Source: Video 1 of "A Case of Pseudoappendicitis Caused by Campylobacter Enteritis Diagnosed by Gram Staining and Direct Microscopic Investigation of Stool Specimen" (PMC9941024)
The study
The authors describe a 35-year-old woman seen at a rural Japanese hospital with fever, malaise, lower abdominal pain, vomiting and watery diarrhoea, who had eaten uncooked liver six days before her visit. They discuss what quick, low-cost stool tests can add to imaging when culture results are not yet available.

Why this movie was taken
Infectious colitis was considered, and a Gram stain of the stool had been done. The stool was then also looked at directly under the microscope, as a follow-up to the stain. This is a single-panel, transmitted-light view of stool material that appears unstained; no fluorescent marker or genetic label is mentioned, so grey tones and colour do not report any particular molecule. The paper does not name the larger objects in the field. Magnification, optics, frame interval and scale are not given, and no clock or scale bar is visible in the frames supplied. The playback speed relative to real time is not stated.

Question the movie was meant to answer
Are there microorganisms in this stool specimen, and if so, what do they look like and do they move?

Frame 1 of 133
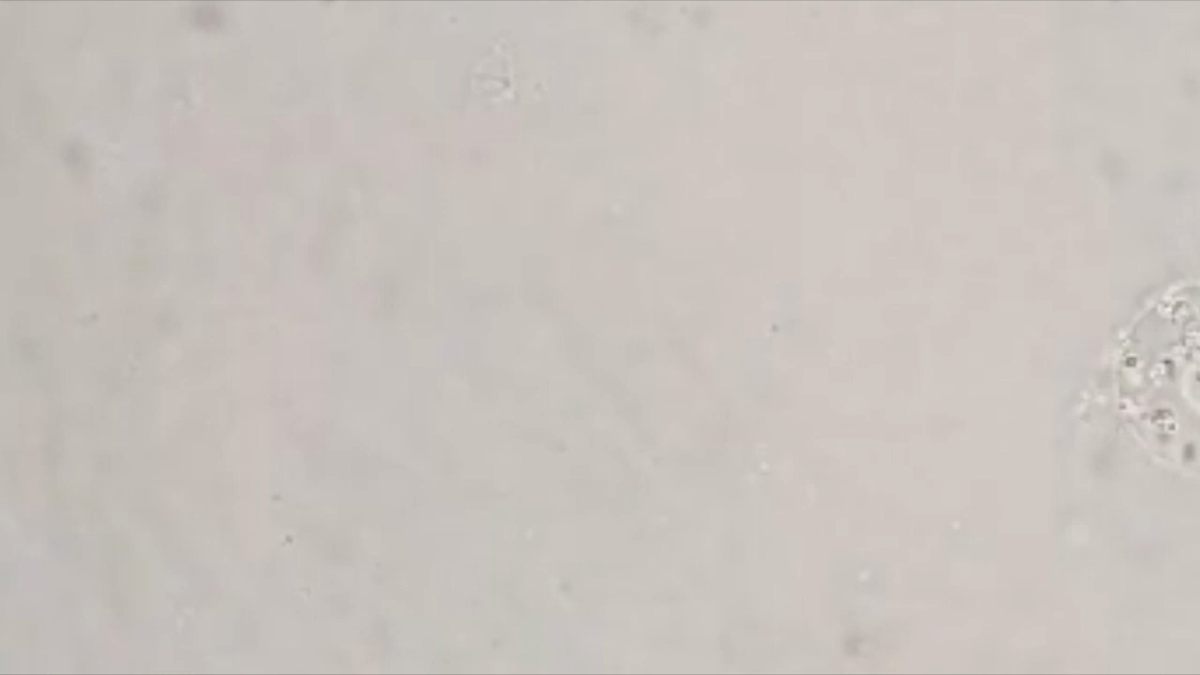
The specimen is a thin film of diarrhoeal stool, a fluid that mixes gut bacteria with mucus, food residue and cells shed from, or recruited to, an irritated bowel wall. Raw liver six days earlier makes Campylobacter a leading suspect, though nothing here identifies it yet. From other work, Campylobacter is a slender curved or spiral rod driven by flagella at its poles; its helical body helps it bore through intestinal mucus to the epithelium, where invasion and inflammation cause watery loss and pain. Stain-free viewing can keep such cells alive, so the movie can test something a Gram stain cannot: whether small bodies swim along directed paths, or merely jitter by Brownian motion or drift with the fluid.

At present the fluid is sparse, with scattered tiny specks, some perhaps bacteria, too poorly resolved to show a rod or spiral shape. A much larger rounded body, cut off by the field edge, has a distinct boundary and packed refractile granules and vacuole-like spaces. It is probably a host cell, such as a leukocyte or degenerating epithelial cell, but an amoeba or debris clump remains possible without scale, a clear nucleus or movement. One still frame cannot establish motility.

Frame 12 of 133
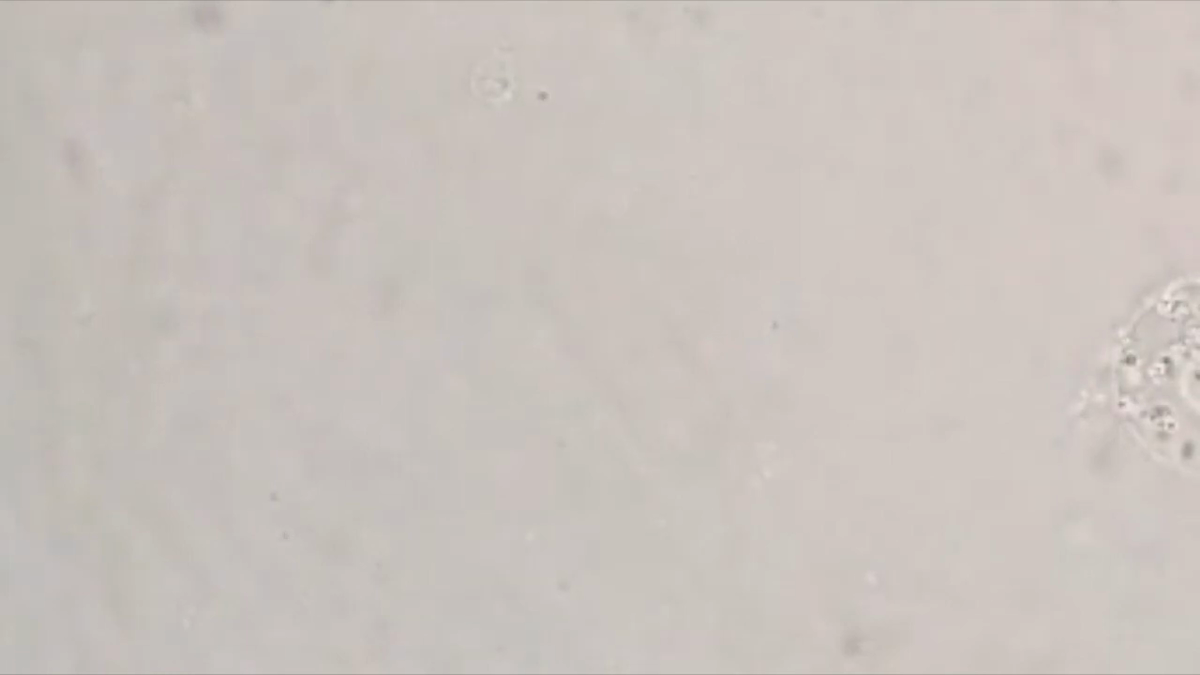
No microbe shows convincing swimming over this short interval. The specks in the fluid stay close to where they were, with no curving or darting track like the one a flagellated Campylobacter would leave if it were swimming. One speck beside the small pale body darkens and shifts by about its own width, while a pair elsewhere fades almost in place. This probably reflects Brownian motion and particles moving in or out of focus, since water molecules constantly jostle bacterium-sized bodies; a slight focus change could also contribute.

The large granular body keeps its outline, and its granules hold nearly the same arrangement, with no pseudopod or streaming cytoplasm. That fits a leukocyte or shed epithelial cell that is resting, dying or dead, and gives no support for a crawling amoeba. The evidence is weak, because amoebae in cooled stool can also stop moving and most of this body lies outside the view.

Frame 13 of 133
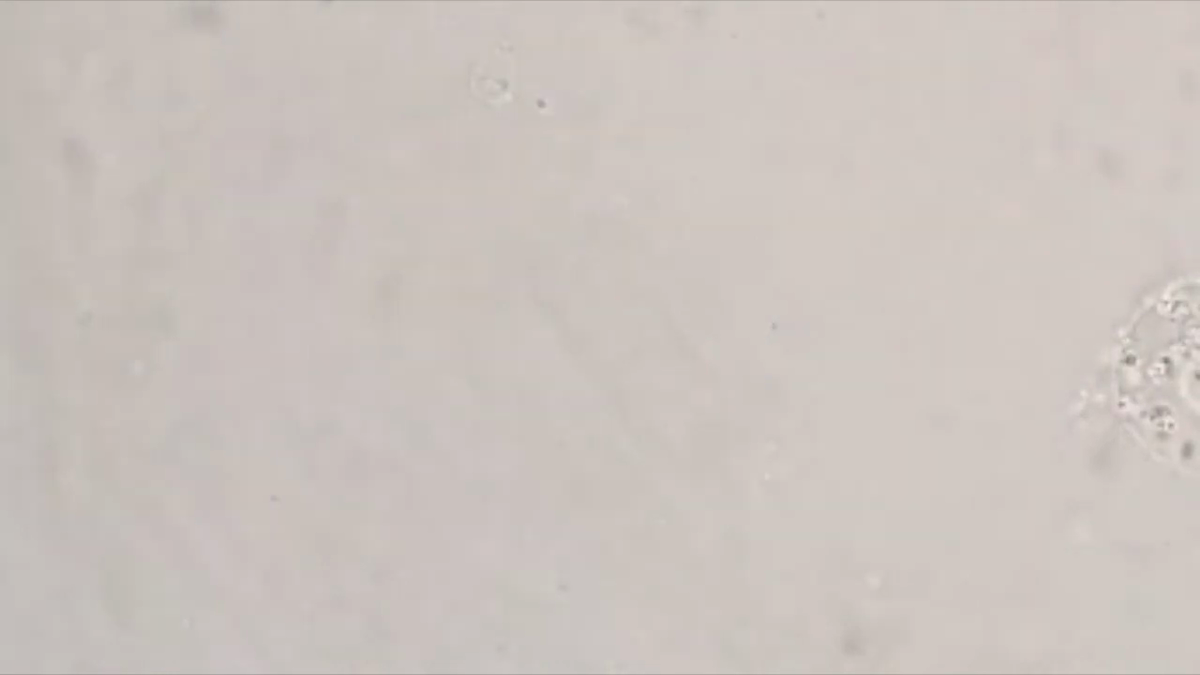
The stool film stays essentially still over this single frame step, and no bacterium can be seen swimming. The dark speck beside the small pale body moves by about its own width and stays next to it, which fits a bacterium-sized particle jostled by water molecules better than one driven by flagella. Most other clear specks hold their places, which also argues against the fluid flowing through this part of the film.

In the large granular body, the outline, the vacuole-like spaces and each recognisable granule stay where they were, so there is still no sign of streaming cytoplasm or a pseudopod. One frame step is too short to tell a resting cell from a dead one.

On the far side of the field, one distinct dark speck vanishes with no path leading away while its neighbour stays put, and several fainter marks fade or appear in place. Video compression redraws such small marks, so the earlier fading pair is weak evidence for particles moving through focus. A fast swimmer could still have been missed.

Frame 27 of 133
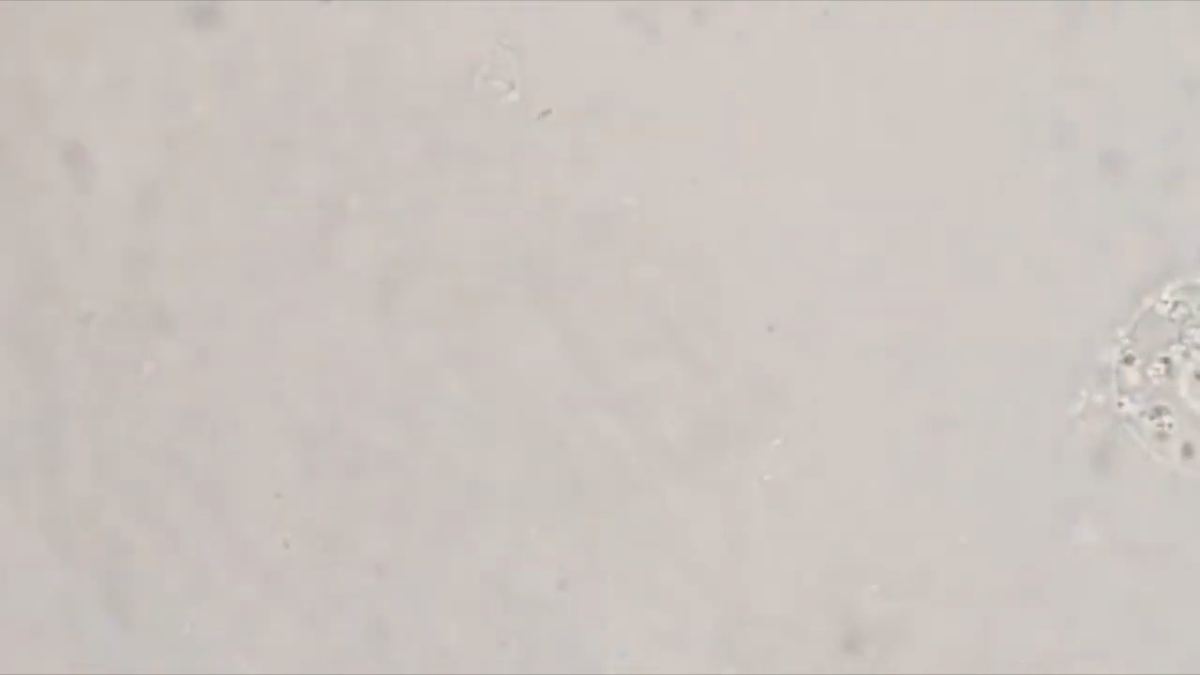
The dark speck beside the small pale body now looks like a short rod tumbling almost in place. It appears as a dot, then elongates slightly, returns to a dot, and finally lengthens along two different directions in turn. A rod seen alternately end-on and side-on would do this, so the speck is probably a bacterium, although motion blur could stretch a round particle. Its turning without net travel fits rotational Brownian motion. A cell stuck by one end and turned by its flagella remains possible, but no regular spin is evident. The rod is too small here to show the curve or spiral expected of Campylobacter.

The dark speck that had vanished on the far side of the field returns at almost the same spot and then stays there, so it had been hidden rather than lost, and it did not swim in. The large granular body keeps its outline and granule arrangement, still without crawling or cytoplasmic streaming.

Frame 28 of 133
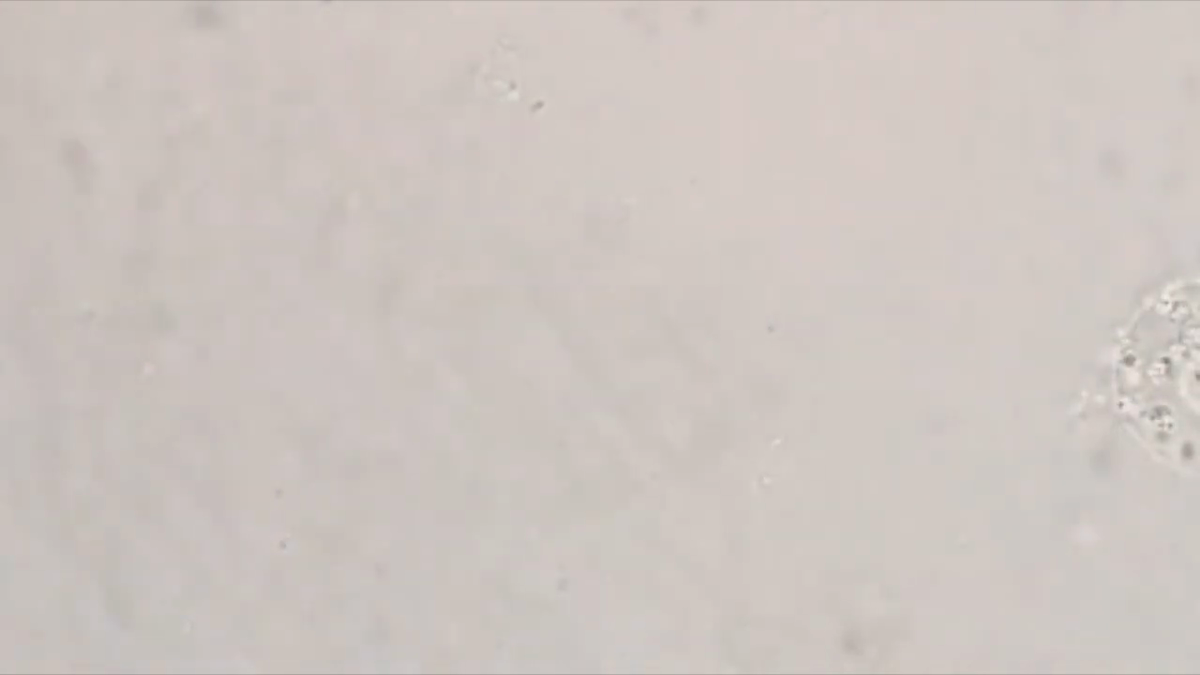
The probable rod beside the small pale body is still being displaced over a very short range. In this single step it moves by roughly its own length toward that body and looks a little shorter and thicker, as it would if it tilted toward the viewer. The other clear specks shift far less or not at all, so fluid flow cannot easily explain the move. Brownian jostling remains the simplest cause. A brief flagellar push could also do this, but one step without a sustained track cannot show it, and the rod's curvature is still unresolved.

The small pale body has a fainter, more broken outline, which probably reflects compression or a slight focus change rather than a cell breaking up. The large granular body keeps its edge, vacuole-like spaces and granules in place, so it again shows no crawling or cytoplasmic streaming. This adds little about whether it is alive.

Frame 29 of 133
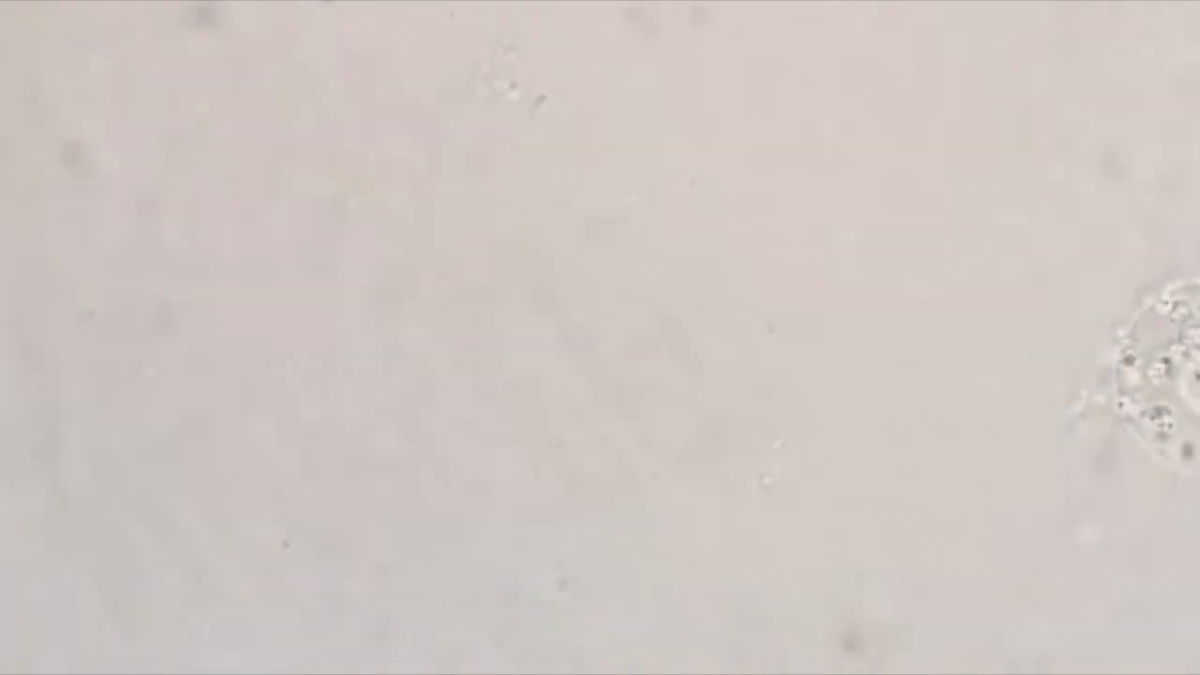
The probable rod beside the small pale body has turned again with almost no net travel. It was short and thick one step ago and is now thinner and longer, lying obliquely, as a rod would look after tilting back into the focal plane. It has not continued toward the pale body, so the last displacement does not extend into a swimming track. That weakens the idea of a flagellar push and favours Brownian tumbling, though a tethered or weakly motile cell is still possible. No curve or spiral can be resolved.

Far from the host-like body, one of two neighbouring specks nearly fades in place while the other stays distinct and shifts by less than its own width. The fading speck may have sunk out of focus, but faint marks elsewhere soften too, so compression could explain it. The large granular body keeps its outline and granule arrangement, with no crawling or streaming.

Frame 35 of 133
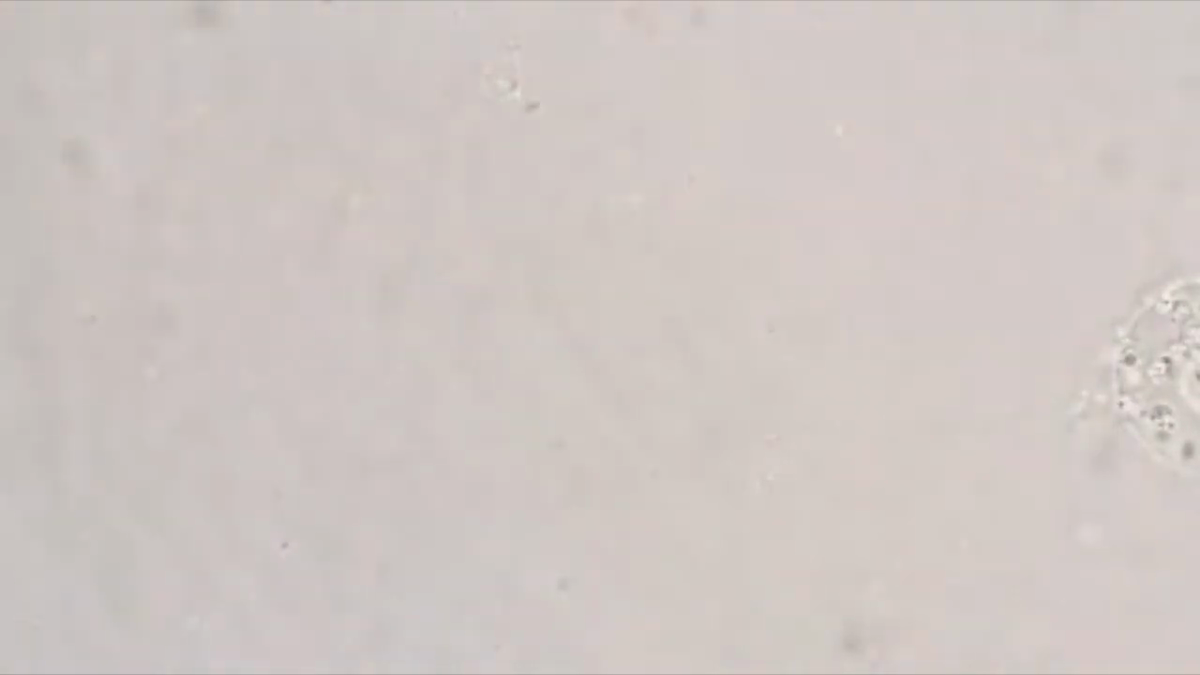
The probable rod beside the small pale body keeps changing orientation without swimming away. It loses its thin, oblique profile, becomes short and thick, and shifts by only about its own length, staying next to the pale body across all six steps. This is probably still Brownian rotation, with the rod tilting toward the viewer. Loose attachment to mucus or debris around the pale body could also keep it close. No curve or flagellar action can be resolved.

In open fluid between this rod and the large granular body, a tiny bright particle emerges and then stays nearly in place for several frames. With no approach track, it more likely came into focus than swam in, and its brightness may reflect its depth rather than its identity. The pale pair nearer the large body fades, through loss of focus or compression.

The large body's edge, vacuole-like spaces and granules hold their arrangement, so there is still no sign of amoeboid crawling.

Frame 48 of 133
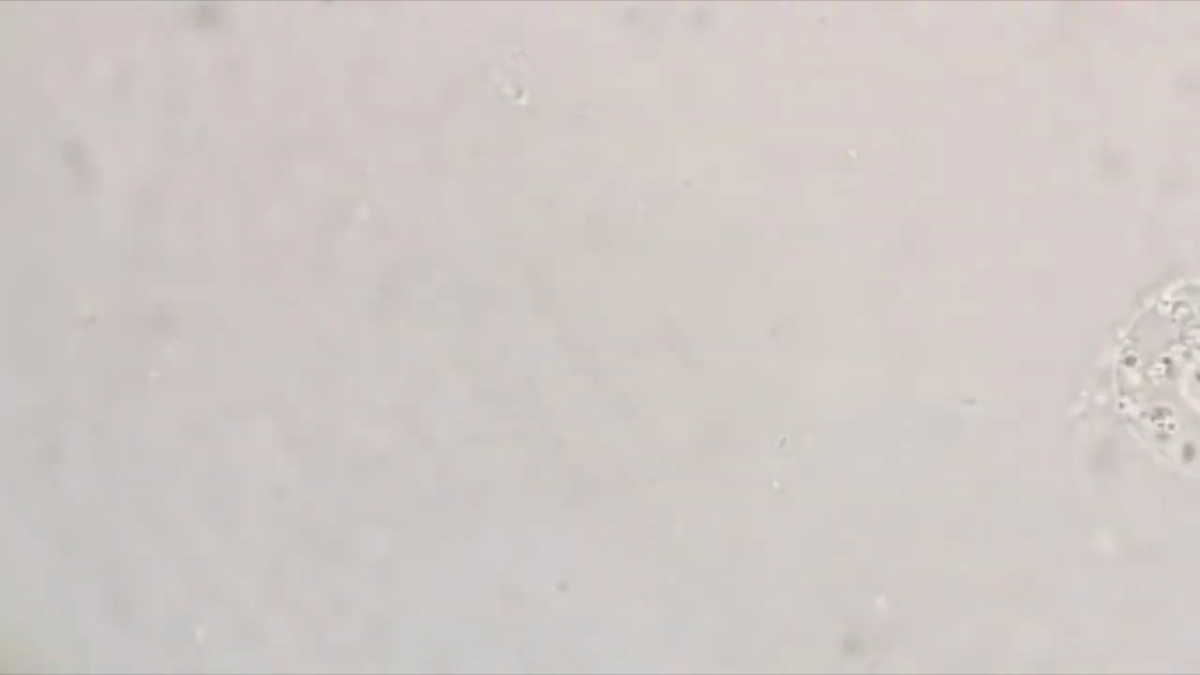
Several slender bodies, probably bacteria, now move through the focal plane. One appears in the fluid near the large granular body as a pale streak, then turns dark and sharper, as a rod changing depth would. It travels about two body lengths away from that body while staying roughly aligned with its path. Suspended pale specks, and the small pale body, drift slightly the other way, so bulk flow does not easily explain this rod's movement. Weak swimming is now plausible, but Brownian motion along a rod's long axis could also do it, and no darting or corkscrewing is seen.

The tiny bright particle in open fluid also lengthens, changes angle and shortens again, so it too is probably a rod. Another dark rod appears late, with a pale spot beside it. The tracked rod by the small pale body moves off by about two of its lengths, lying level and paling to a faint streak as if it were leaving the focal plane. That weakens the idea of firm attachment. Spiral shape remains unresolved.

The large body neither drifts nor crawls, so it has probably settled or stuck to the glass.

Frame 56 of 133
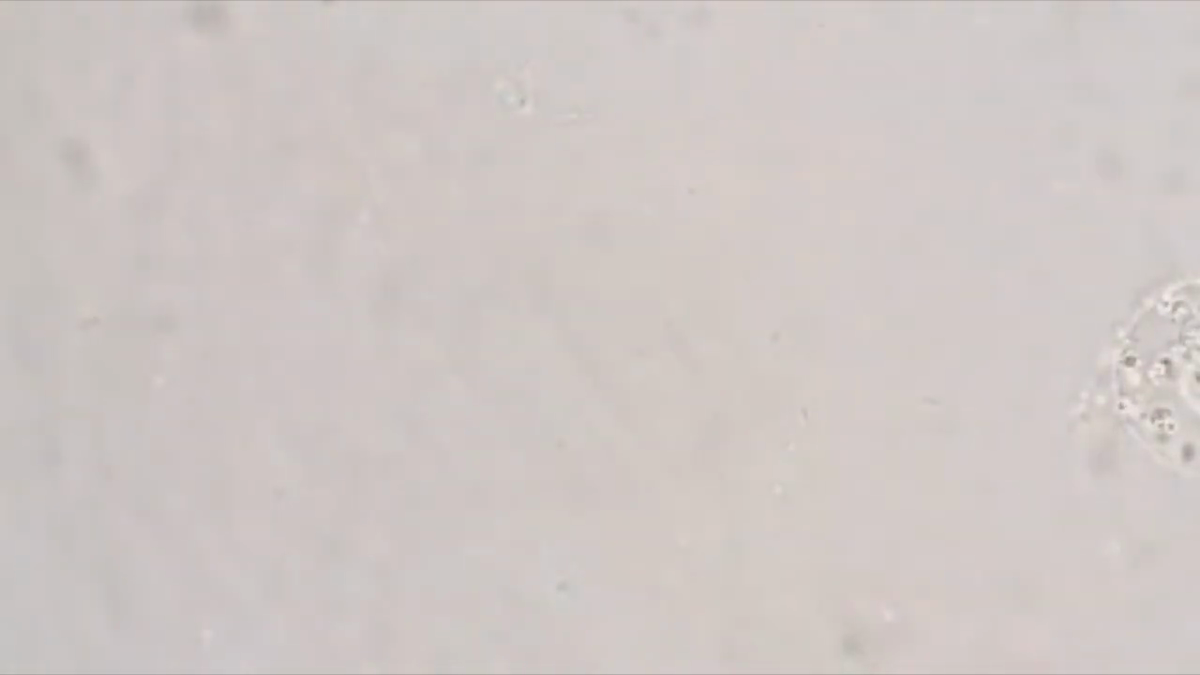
The rod near the large granular body keeps moving away from it, which makes weak swimming somewhat more plausible. It hardly moves for the first few frames, then advances about two more body lengths with its long axis close to its path and no reversal. Out-of-focus or pale specks nearby drift slightly the other way, so simple bulk flow is a poor explanation. Brownian motion along a rod's long axis, or flow that differs with depth, could still produce so short a track. The rod travels without visible corkscrewing, and it pales late, probably as it leaves the focal plane.

In open fluid, the other dark rod stays near its place and fades to a pale mark. The pale spot beside it shifts by more than a rod's length, against the drift of nearby specks, and then shows as a dark rod, as if it had changed depth on the way. It blurs midway, so the link is only probable. Beside the small pale body, the thin level streak comes back toward that body by about one length, so its trip outward was not a sustained run. No curve or spiral is resolved.

The large granular body keeps its edge and granule arrangement, still without amoeboid crawling.

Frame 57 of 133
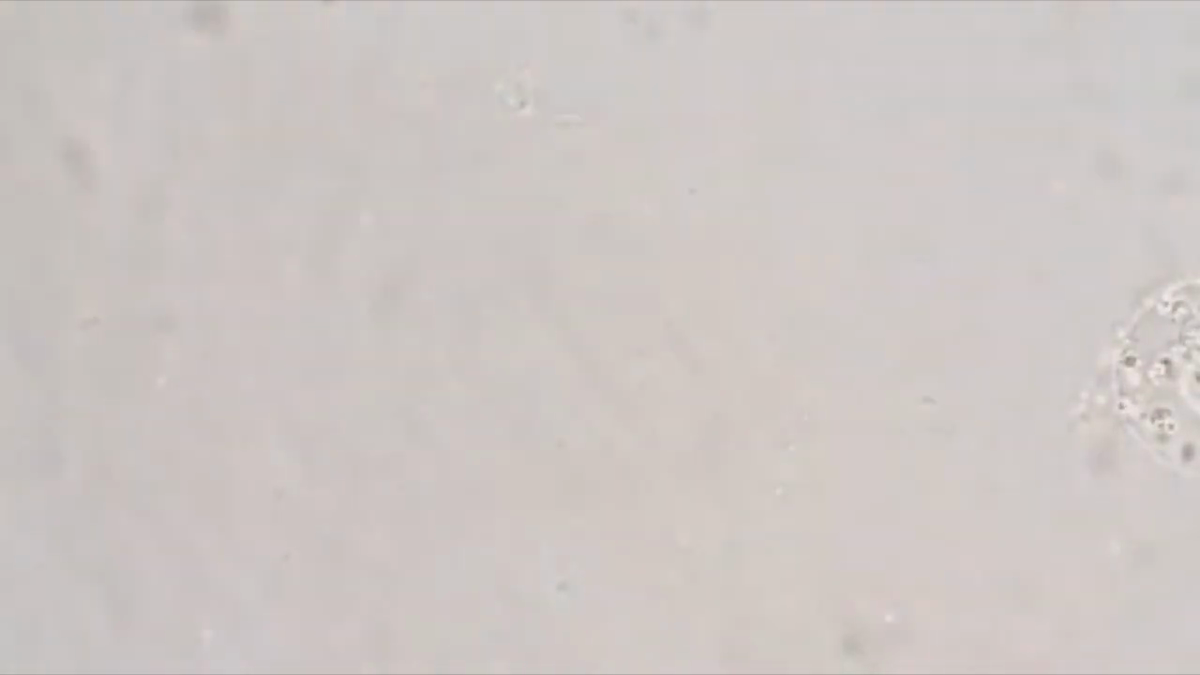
The stool film shows no clear swimming in this single step. The rod that had been moving away from the large granular body shifts by less than its own length and keeps its oblique angle. It looks darker and more distinct, so it has probably not left the focal plane as its earlier paling suggested. Its small shift neither extends nor rules out a weak swimming track.

In open fluid, the other dark rod and a separate speck both disappear, with no path leading away. They may have sunk out of focus, but the background tone changes at the same moment, so compression could have erased such faint marks. Their loss is not evidence of darting. Beside the small pale body, the thin streak stays nearly in place and looks paler, with no curve or spiral resolved.

The large body's edge and granules hold still, again with no crawling or streaming.

